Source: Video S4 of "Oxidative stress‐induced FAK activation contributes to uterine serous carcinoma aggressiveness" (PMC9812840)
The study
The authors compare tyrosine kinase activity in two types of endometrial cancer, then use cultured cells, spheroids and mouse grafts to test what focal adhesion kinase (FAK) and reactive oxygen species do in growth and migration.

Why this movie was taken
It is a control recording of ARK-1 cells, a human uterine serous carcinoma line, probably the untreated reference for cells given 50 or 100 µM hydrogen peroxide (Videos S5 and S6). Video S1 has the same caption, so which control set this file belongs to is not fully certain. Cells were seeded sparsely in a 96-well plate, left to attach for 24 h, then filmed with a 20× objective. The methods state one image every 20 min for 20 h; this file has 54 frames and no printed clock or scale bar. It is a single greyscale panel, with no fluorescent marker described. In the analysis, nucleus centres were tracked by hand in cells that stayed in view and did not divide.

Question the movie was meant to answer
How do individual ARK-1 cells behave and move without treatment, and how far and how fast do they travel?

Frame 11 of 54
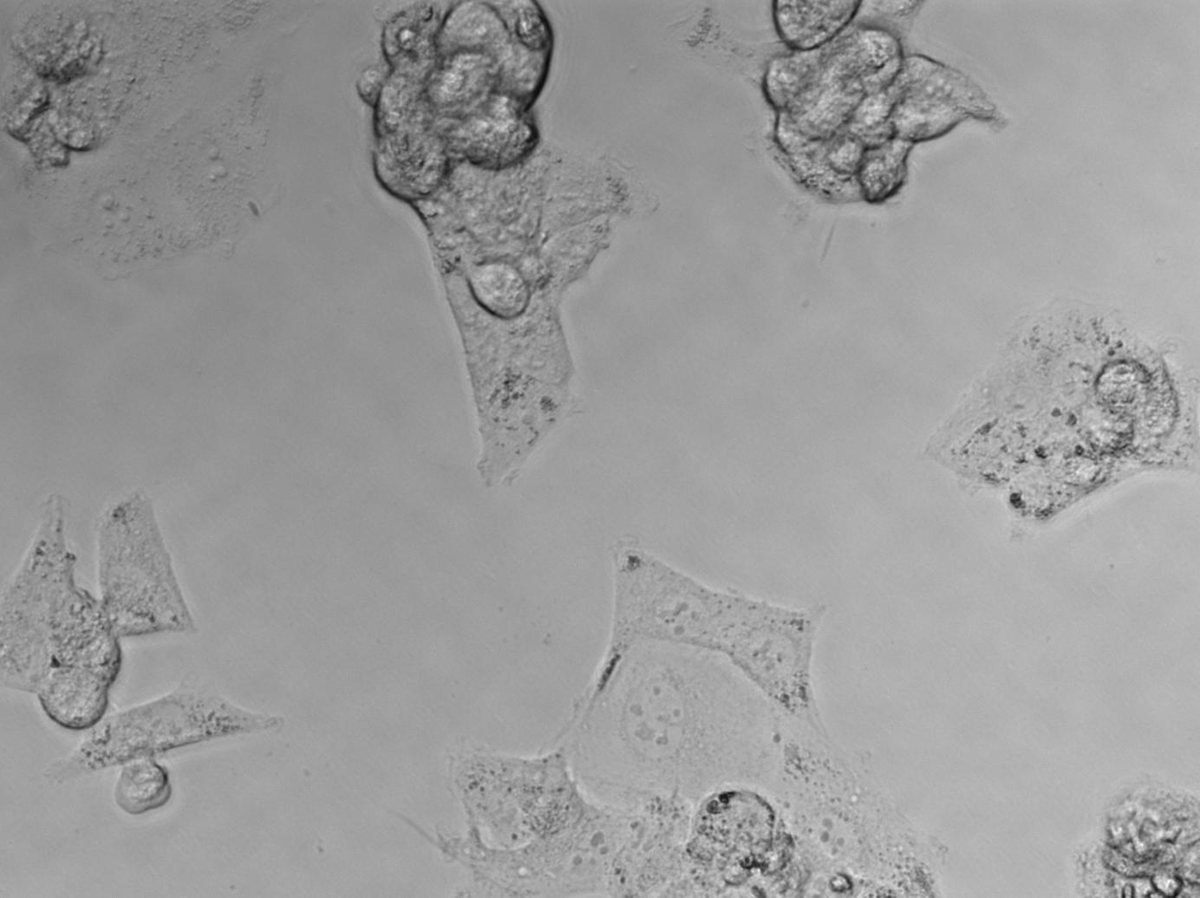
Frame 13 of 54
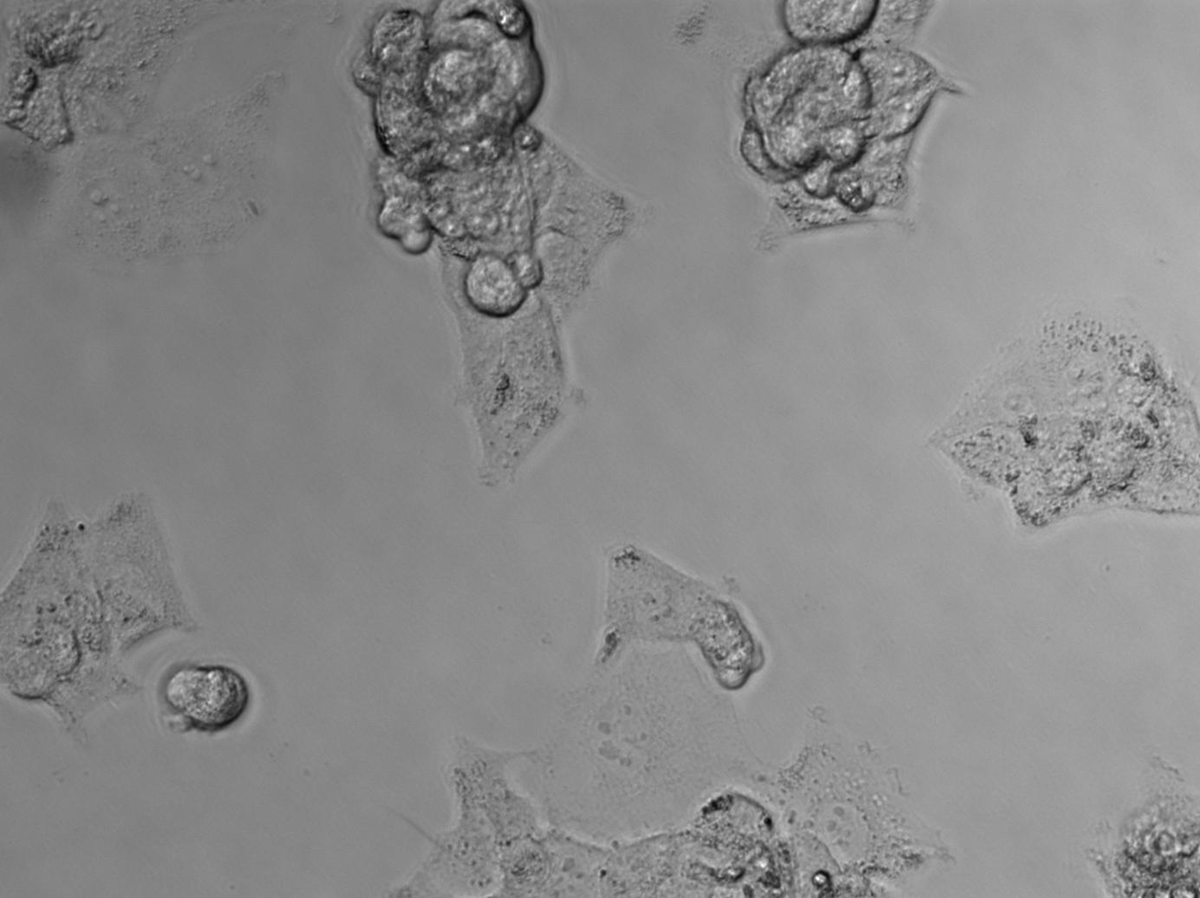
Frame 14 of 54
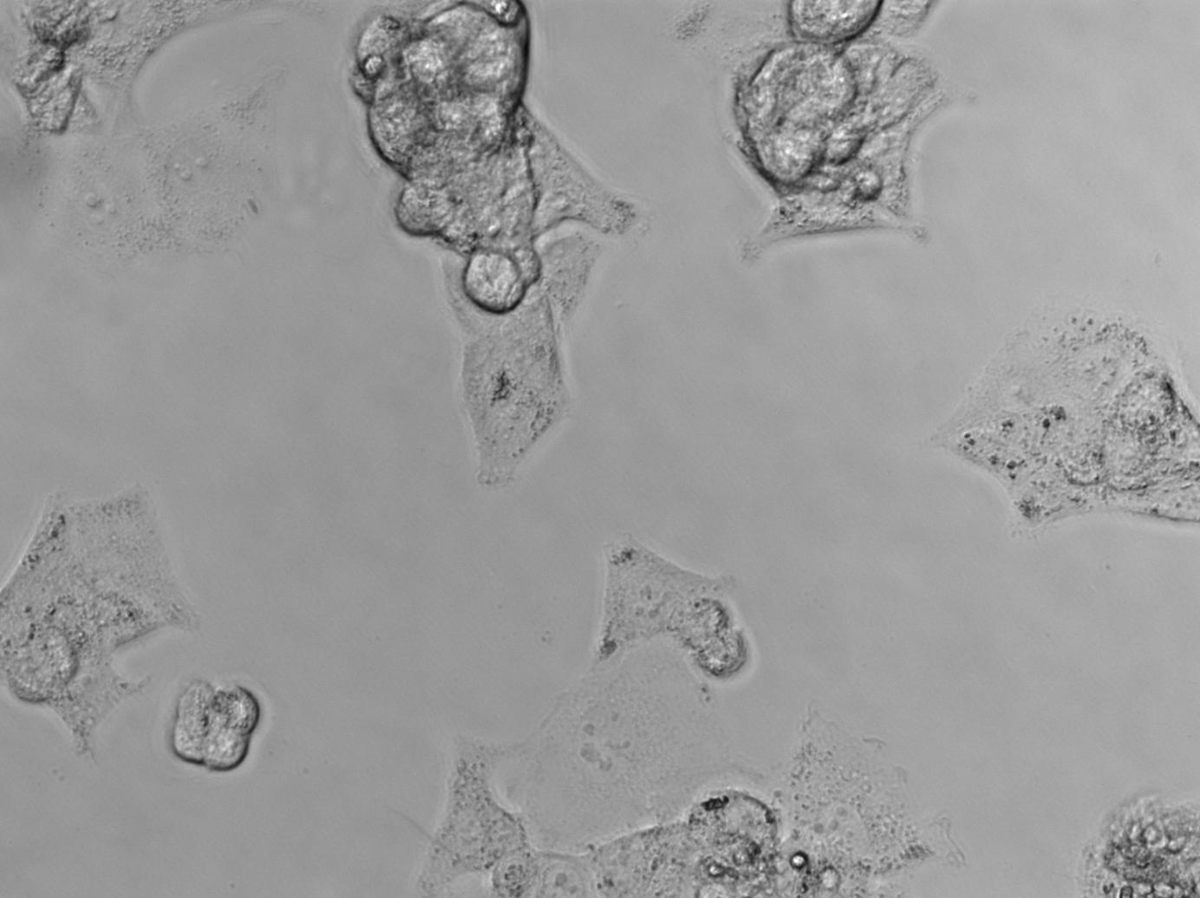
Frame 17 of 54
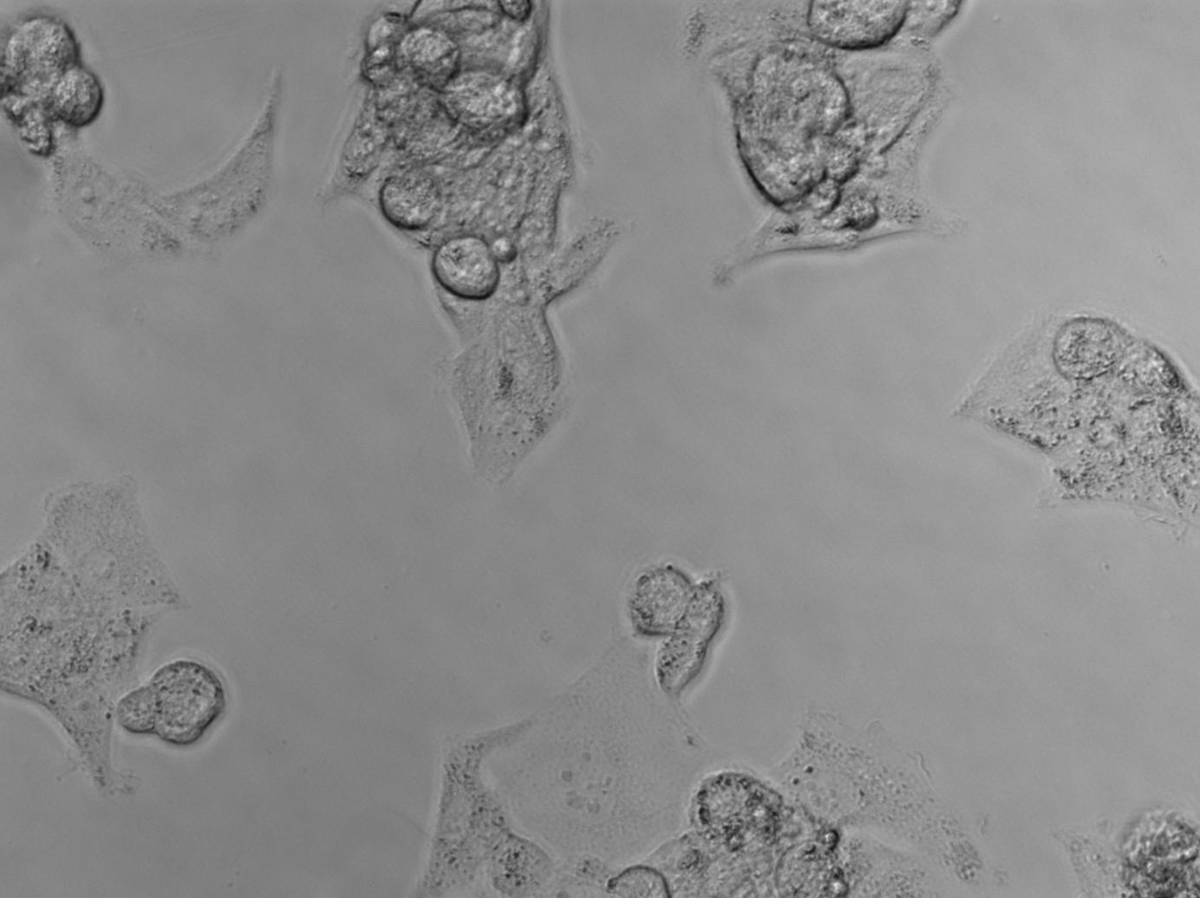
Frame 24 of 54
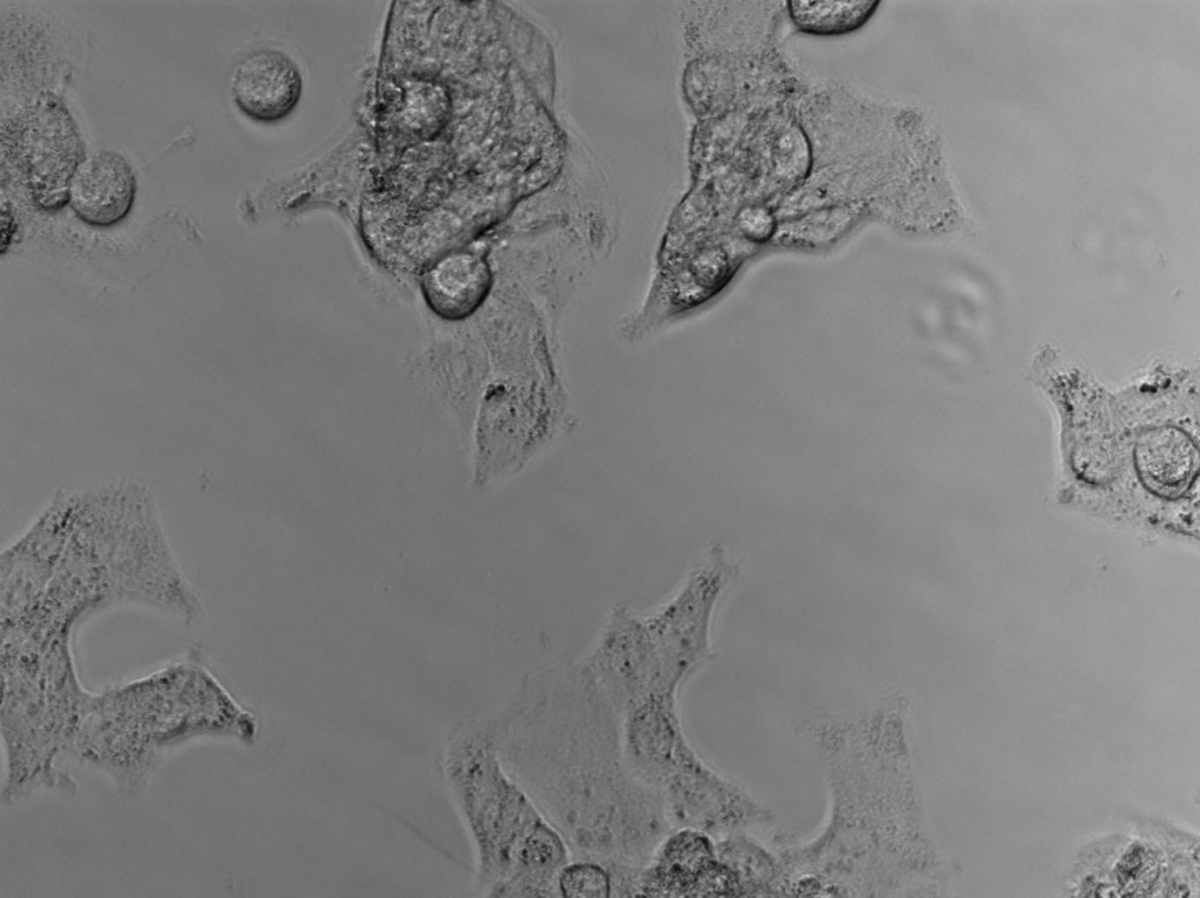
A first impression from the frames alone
One cell seems to stay round for about 11 h without dividing, dying or spreading. Seen: a sphere appears on the tail by frame 10 and can be followed, moving only in small steps, in nearly every sampled image to frame 44 (nominally 11 h). It keeps a smooth, dark rim while neighbours round and re-spread within 20-40 min. A small satellite sphere sits beside it at about frames 31-38, and in frames 42-44 it looks partly enclosed at the cluster edge. The notes mention it only once, when it rounds up. Known: clear mitoses in this movie finish in about 1-2 h. Inference: it could be a prolonged mitotic arrest, a live cell perched on others without substrate adhesion, or a cell being engulfed (entosis-like). The satellite could be a bleb, fragment or micro-cell. Identity is least certain while the cluster reshapes around frames 22-24 and 38-40.

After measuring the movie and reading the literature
A round cell stays perched for eleven hours
In an untreated culture of uterine cancer cells, one cell stays ball-shaped for about 11 hours at the edge of a cell cluster with no visible division or death; it is probably sitting on its neighbours, but this was not directly tested.

Nothing in this file can decide what the cell is: it has one focal plane and no nuclear, membrane or viability label. What can be settled is that it exists and lasts.

At the junction between the central cluster and its flat tail, one smooth-rimmed sphere is present in 35 of 35 original frames, 10-44, about 11 h at the stated interval. A ring-fit score stayed between 11.2 and 19.7, against a maximum of 8.0 at 57 random places. Seeded once at frame 13, an unaided tracker followed it through frame 45 and lost it at 46-47. I accept one cell for frames 10-44, and not beyond 45. The first reader's observation stands, with additions: an oval body is already there in frames 6-9, emerging from a pile, and the satellite is visible on and off from about frame 10.

Two isolated mitoses in the same movie both went from round to cleaved within about two to five frames. The sphere shows no stable plate or furrow through frame 43. Its size, however, does not separate it from mitosis: radius about 31 px, against 35 px for one dividing cell and 31-33 px for the other. Prolonged arrest stays open, at about 17%.

The sphere looks alive: it deforms and its interior changes (correlation 0.49, against 0.92 for an inert ball), but rotation or focus could do the same. For many frames it overhangs the sheet edge, so it is not then fully engulfed. Its steps follow neighbouring cells after stage jitter is removed (r 0.69 and 0.79), yet they are more than twice as variable, so it is attached to moving neighbours but not simply carried. A ring with an inner body at frames 50-51 could be a cell-in-cell figure or a sheet edge seen through a sphere.

My reading, inferred from one cell, is a live, unspread cell perched on its neighbours, about 65% likely. One of the five other movies, S5, has a comparable body riding on a colony for about 10 h, of unknown viability; the rest were only sampled.

The passages read, Figs 3 and 5 and the supplement do not mention it. The nearest paper opened, PMC5624876, already shows round cells inside, and under a drug on top of, adherent cancer cells. What is left is one timed, unlabelled example in ARK-1: real, but of low interest.

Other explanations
1. PROLONGED MITOTIC ARREST, about 17%. For: round, smooth rim; its radius (about 31 px) equals that of mitosis B (31-33 px) though below A (35 px), so size does not exclude it. Against: no stable plate or furrow seen in frames 13-43, though the optics may not show one; it emerges from a pile rather than from a flat cell. A dark mass with bright lobes at 44-46 could be an ordinary late division or overlap.
2. ENTOSIS OR PARTIAL ENGULFMENT, about 12%. For: within the cluster outline at 39-45; ring with inner body and crescent at 50-51. Against: overhangs free background earlier; the crescent may be a sheet edge seen through a sphere, as seems so for a body in S5 frame 1. No host vacuole or crescent nucleus resolved.
3. DYING OR DEAD CELL, about 5%. Against: no shrinkage or fragmentation, unlike the blebbing cell in S5 frames 14-18 - yet that blebbing cell became smooth and round again, so looks alone are a weak viability test.
4. DIFFERENT CELLS IN TURN, about 1% for frames 10-44; quite possible after 45.
Satellite: bleb, fragment or small neighbour, unresolved.

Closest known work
Nearest, opened: PMC5624876 (passages), entosis in substrate-dependent A431 and MCF7. Same: round cells on or in an adherent cell for hours (inner-cell stages about 1, 7, 3, 3 and >24 h); under brefeldin A a rounded cell sits in a crater on a spread cell without being covered. Differs: other lines, drug for that perched state, internalisation shown by microscopy.
Opened: PMC5505699 (passages): mitosis drives entry into adherent hosts; detached interphase cells overlaid on adherent 16HBE barely penetrate. Same: round cell on adherent hosts. Differs: labelled, other line.
Abstract only: PMC7563411, PMC6797985, PMC7862473, entosis review and survival without matrix contact.
Left as new: only one timed example in untreated ARK-1; no such ARK-1 report appeared in 5 searches.

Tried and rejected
Handover or splicing within 10-44: rejected by full-rate views and unaided tracking over 13-45. Re-spreading between sampled images: rejected, the rim is in 35 of 35 frames; events shorter than one interval cannot be excluded. Stage jitter as the source of its movement with neighbours: rejected. My own earlier argument that it is smaller than mitotic cells: dropped, mitosis B has the same radius. A purely passive, carried sphere: not supported, it moves more than its neighbours. Ring at 50-51 as proof of entosis: rejected, overlap explains it as well.

